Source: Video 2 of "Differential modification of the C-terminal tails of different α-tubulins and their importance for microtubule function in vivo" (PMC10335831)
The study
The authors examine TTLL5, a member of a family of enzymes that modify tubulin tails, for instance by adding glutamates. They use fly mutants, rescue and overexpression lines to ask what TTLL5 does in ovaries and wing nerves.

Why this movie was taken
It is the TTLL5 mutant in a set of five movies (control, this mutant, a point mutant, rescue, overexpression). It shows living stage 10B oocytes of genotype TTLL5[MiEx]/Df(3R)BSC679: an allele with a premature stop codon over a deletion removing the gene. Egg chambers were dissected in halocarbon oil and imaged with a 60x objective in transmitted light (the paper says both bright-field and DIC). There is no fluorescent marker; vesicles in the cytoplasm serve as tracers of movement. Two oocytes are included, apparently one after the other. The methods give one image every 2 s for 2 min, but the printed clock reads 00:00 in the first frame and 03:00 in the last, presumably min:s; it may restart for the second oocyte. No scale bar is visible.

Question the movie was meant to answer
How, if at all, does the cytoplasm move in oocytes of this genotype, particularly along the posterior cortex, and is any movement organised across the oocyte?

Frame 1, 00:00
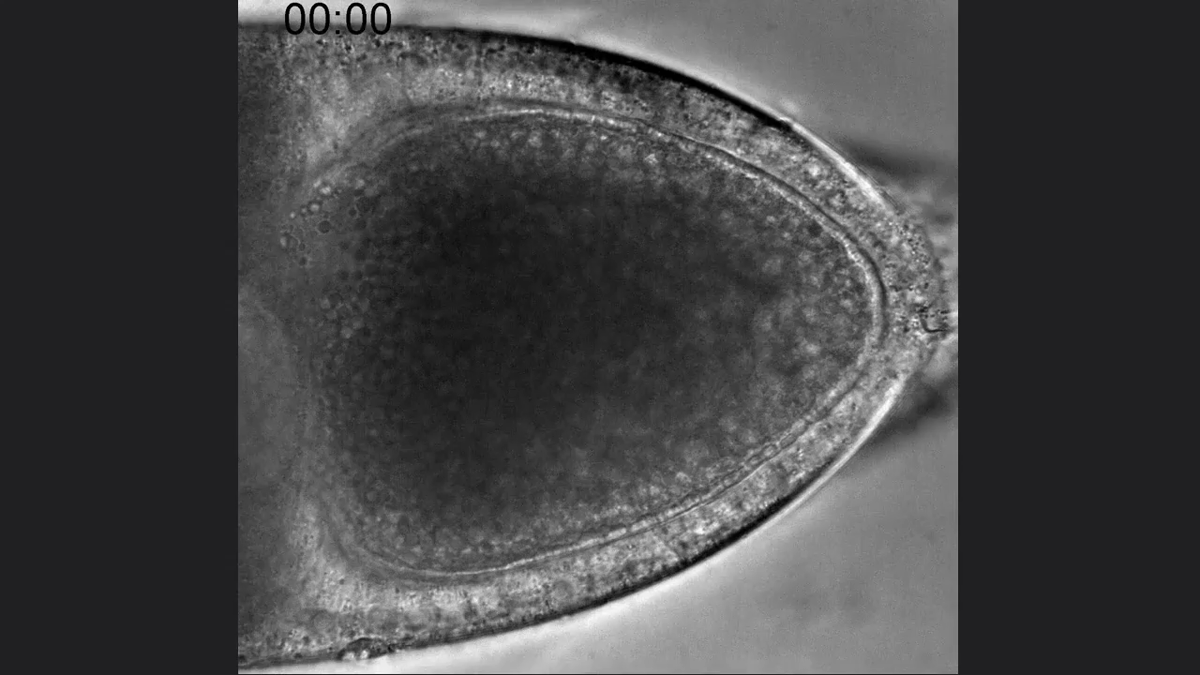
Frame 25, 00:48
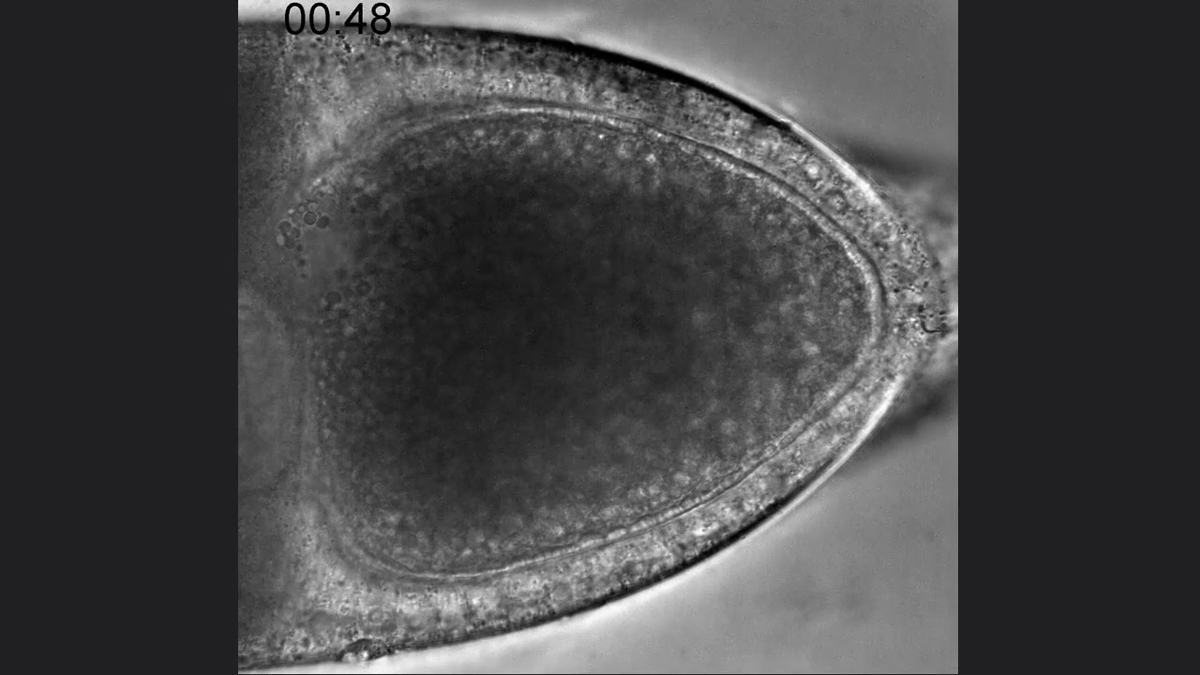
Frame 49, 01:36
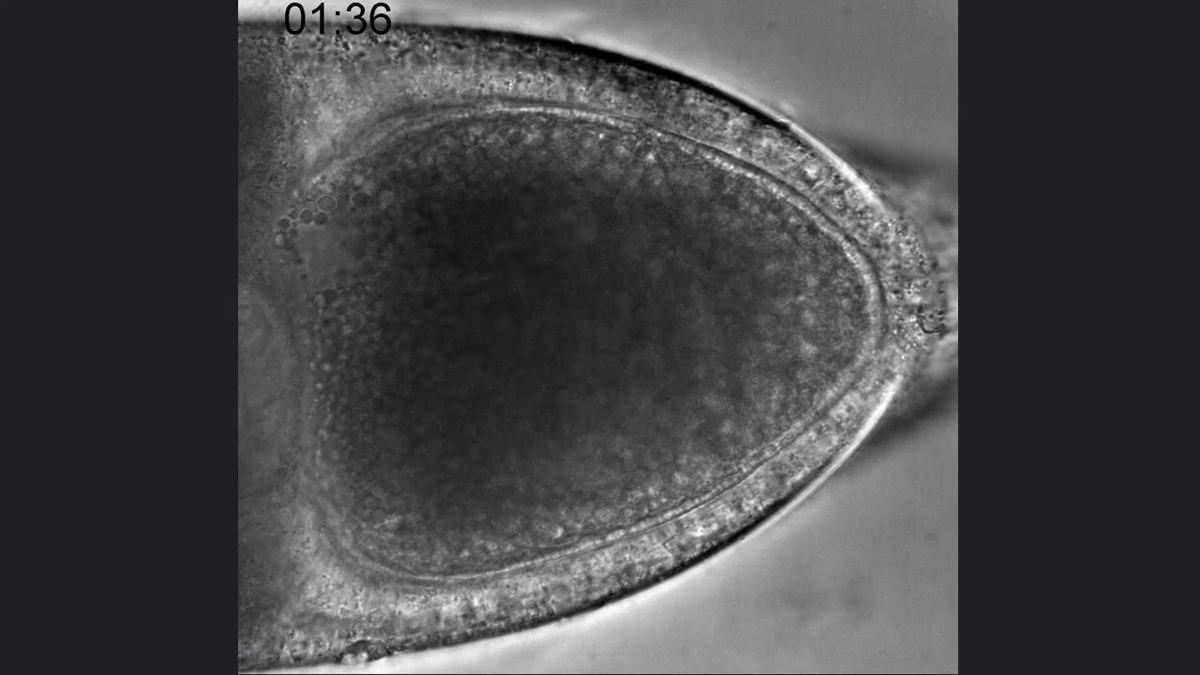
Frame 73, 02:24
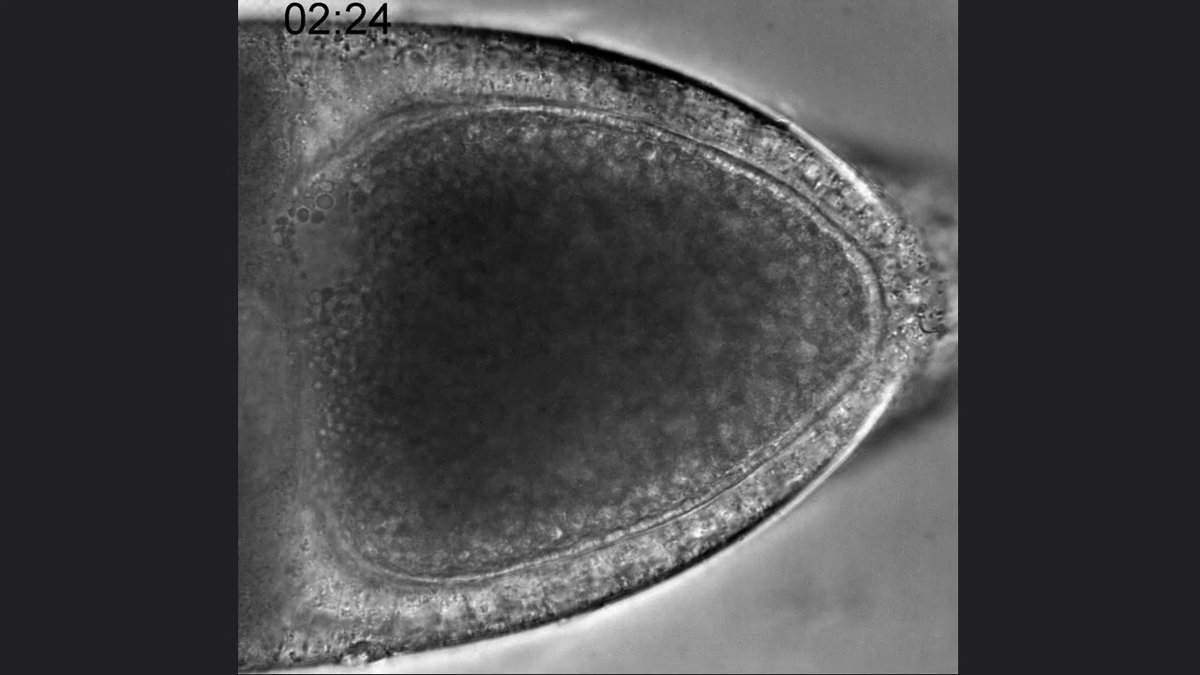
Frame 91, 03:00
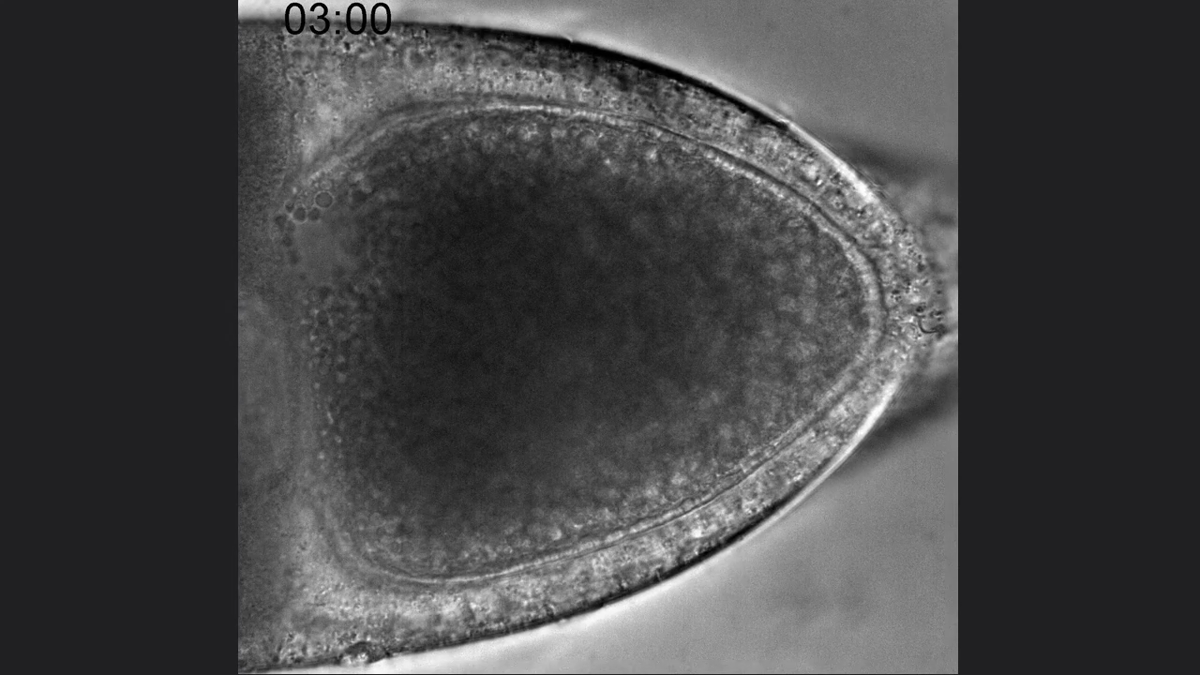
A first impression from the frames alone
Without TTLL5, streaming may become confined to the core instead of being lost, leaving the posterior cortex outside the circulation. Seen: core yolk drifts in one sustained direction in the first oocyte and circles in the second, while vesicles or texture inside the posterior cortex do not travel along it. The earlier measurements gave about 1.4 and 1.6% of oocyte length per minute at the posterior, against 8 and 12% in controls, with a smaller core reduction (about 4 versus 7%). Known: oocytes without kinesin-1 have no flows. Inference: TTLL5 may matter most where kinesin must pull or slide cortical microtubules, so losing it would change where force couples to cytoplasm more than whether force exists. A lingering peripheral actin mesh or a slightly young stage could give the same pattern.

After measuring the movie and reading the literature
Weak inner swirls remain without the TTLL5 enzyme
In two of two fly eggs lacking the TTLL5 enzyme the inner contents still move slowly and steadily while the layer near the rear edge barely moves, but the paper already reports a rear-biased loss, and the inside is itself about three times slower than in the two control eggs.

The question was whether an oocyte without TTLL5 loses streaming, or keeps it in the core while the posterior cortex drops out. Other depths, stage and the cytoskeleton could not be tested, so every cause below is inference.

Streaming is not lost. In 2 of 2 null oocytes the interior moves steadily for three minutes, at 1.7 and 2.3% of oocyte length per minute, above the 0.3-0.6 floor of unmoving follicle cells. Just inside the posterior cortex the ooplasm is almost still (0.4, 0.8; kymographs near vertical). Faster flow would have been seen: controls read 6-8 in the sub-rim layer and injected motion was recovered, though under-read when diluted with static texture. Duplicate frames, frozen end frames and drift do not explain it.

Several measurements go against the claim as written. The core is slowed about threefold, the posterior sub-rim layer about sixfold. A still rim also occurs in one control and one rescued oocyte, and a slow interior in one rescued and one overexpressing oocyte. Mutant 1's posterior drifts steadily at 13-18% depth. The swirl index does not separate mutant 2 from control 2, so its separate swirls rest on the flow map. What survives is a ratio: posterior sub-rim over interior speed is 0.52-0.82 in the nulls and 0.98-1.48 in the controls over eight analysis settings, but one rescue and one overexpression oocyte overlap the nulls. The enzyme-dead allele is clearer: 2 of 2 oocytes keep anterior flow above a motionless posterior.

The simplest reading is weaker kinesin drive throughout, which hinders the switch from short-range vortices to one rotation described in PMC7616086. The paper's loss of Khc from the inner ooplasm as well as the posterior fits this better than force moved to the core. Rescue 2 cautions against it: as slow as the nulls, yet one rotation. Stage or a lingering mesh remains a real rival, since the mesh clears from the centre first at stage 10B (PMC2034408).

The source paper already says mutant streaming is disrupted 'especially in the posterior part of the oocyte' or disordered throughout, plots these oocytes in Figure 6B, and draws anterior-confined flow in Figure 6D, for the point mutant. The finding is therefore reported; the depth ratio adds a number from two oocytes per genotype, not a result.

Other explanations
1. Coupling lost specifically at the posterior cortex, circulation confined to the core (first reader; about 15%). For: lower ratio in 4 of 4 mutants than in 2 of 2 controls. Against: core down 3-fold; inner Khc lost; still rim in control 2 and rescue 2; mutant 1 posterior drifts at 13-18%L; null ratios overlap rescue 2 and overexpression 2.
2. Slightly younger stage or lingering actin mesh (about 20%). For: PMC2034408 says the mesh starts to disappear from the oocyte centre in stage 10B with onset of fast streaming, which predicts flow inside first (the prediction is mine). Against: 76% and 100% abnormal against 0 of 17 controls argues against chance staging for the genotype, not for these two oocytes. Mesh not imaged.
3. Focal plane or static overlying texture (about 10%). For: control 2 rim 0.72 with fixed kymograph lines; half-strength injected flow under-read. Against: point-mutant vesicles are sharp and still along the posterior.
4. Drift, duplicate frames, splice: rejected.

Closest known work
Nearest: PMC10335831 (source, opened): same oocytes, posterior-biased disruption and disordered flow; left as new: only the depth-resolved speeds and posterior/interior ratio, in two oocytes per genotype. PMC7616086 (opened): early transient short-range vortices, later a cell-spanning vortex; no TTLL5. PMC2034408 (opened): mesh leaves the centre first at stage 10B, persistent mesh blocks late streaming, khc null blocks all flow; no tubulin modification. PMC13622435, PMC5688094, PMC5701211: search abstracts only. Lu 2016 and Monteith 2016, cited by the source, did not appear in the searches and were not read.

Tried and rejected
Rim speed and rim/interior ratio as mutant markers: rejected (control 2, rescue 2). Slow interior as mutant marker: rejected (rescue 2, overexpression 2). Swirl index as marker: does not separate mutant 2 from control 2. 'Core only mildly slowed' and 'posterior wholly outside the circulation' (mutant 1): rejected. PIV without static-image removal under-read flow. 12 s lag lost fast control flow, with up to half of windows rejected, which narrows its ratios; both lags are reported. Window bootstrap gave null intervals 0.41-0.78 and 0.49-0.60, controls 0.92-1.25 and 1.10-1.51, but windows are not independent oocytes. Three early batch runs returned nothing and were rerun.

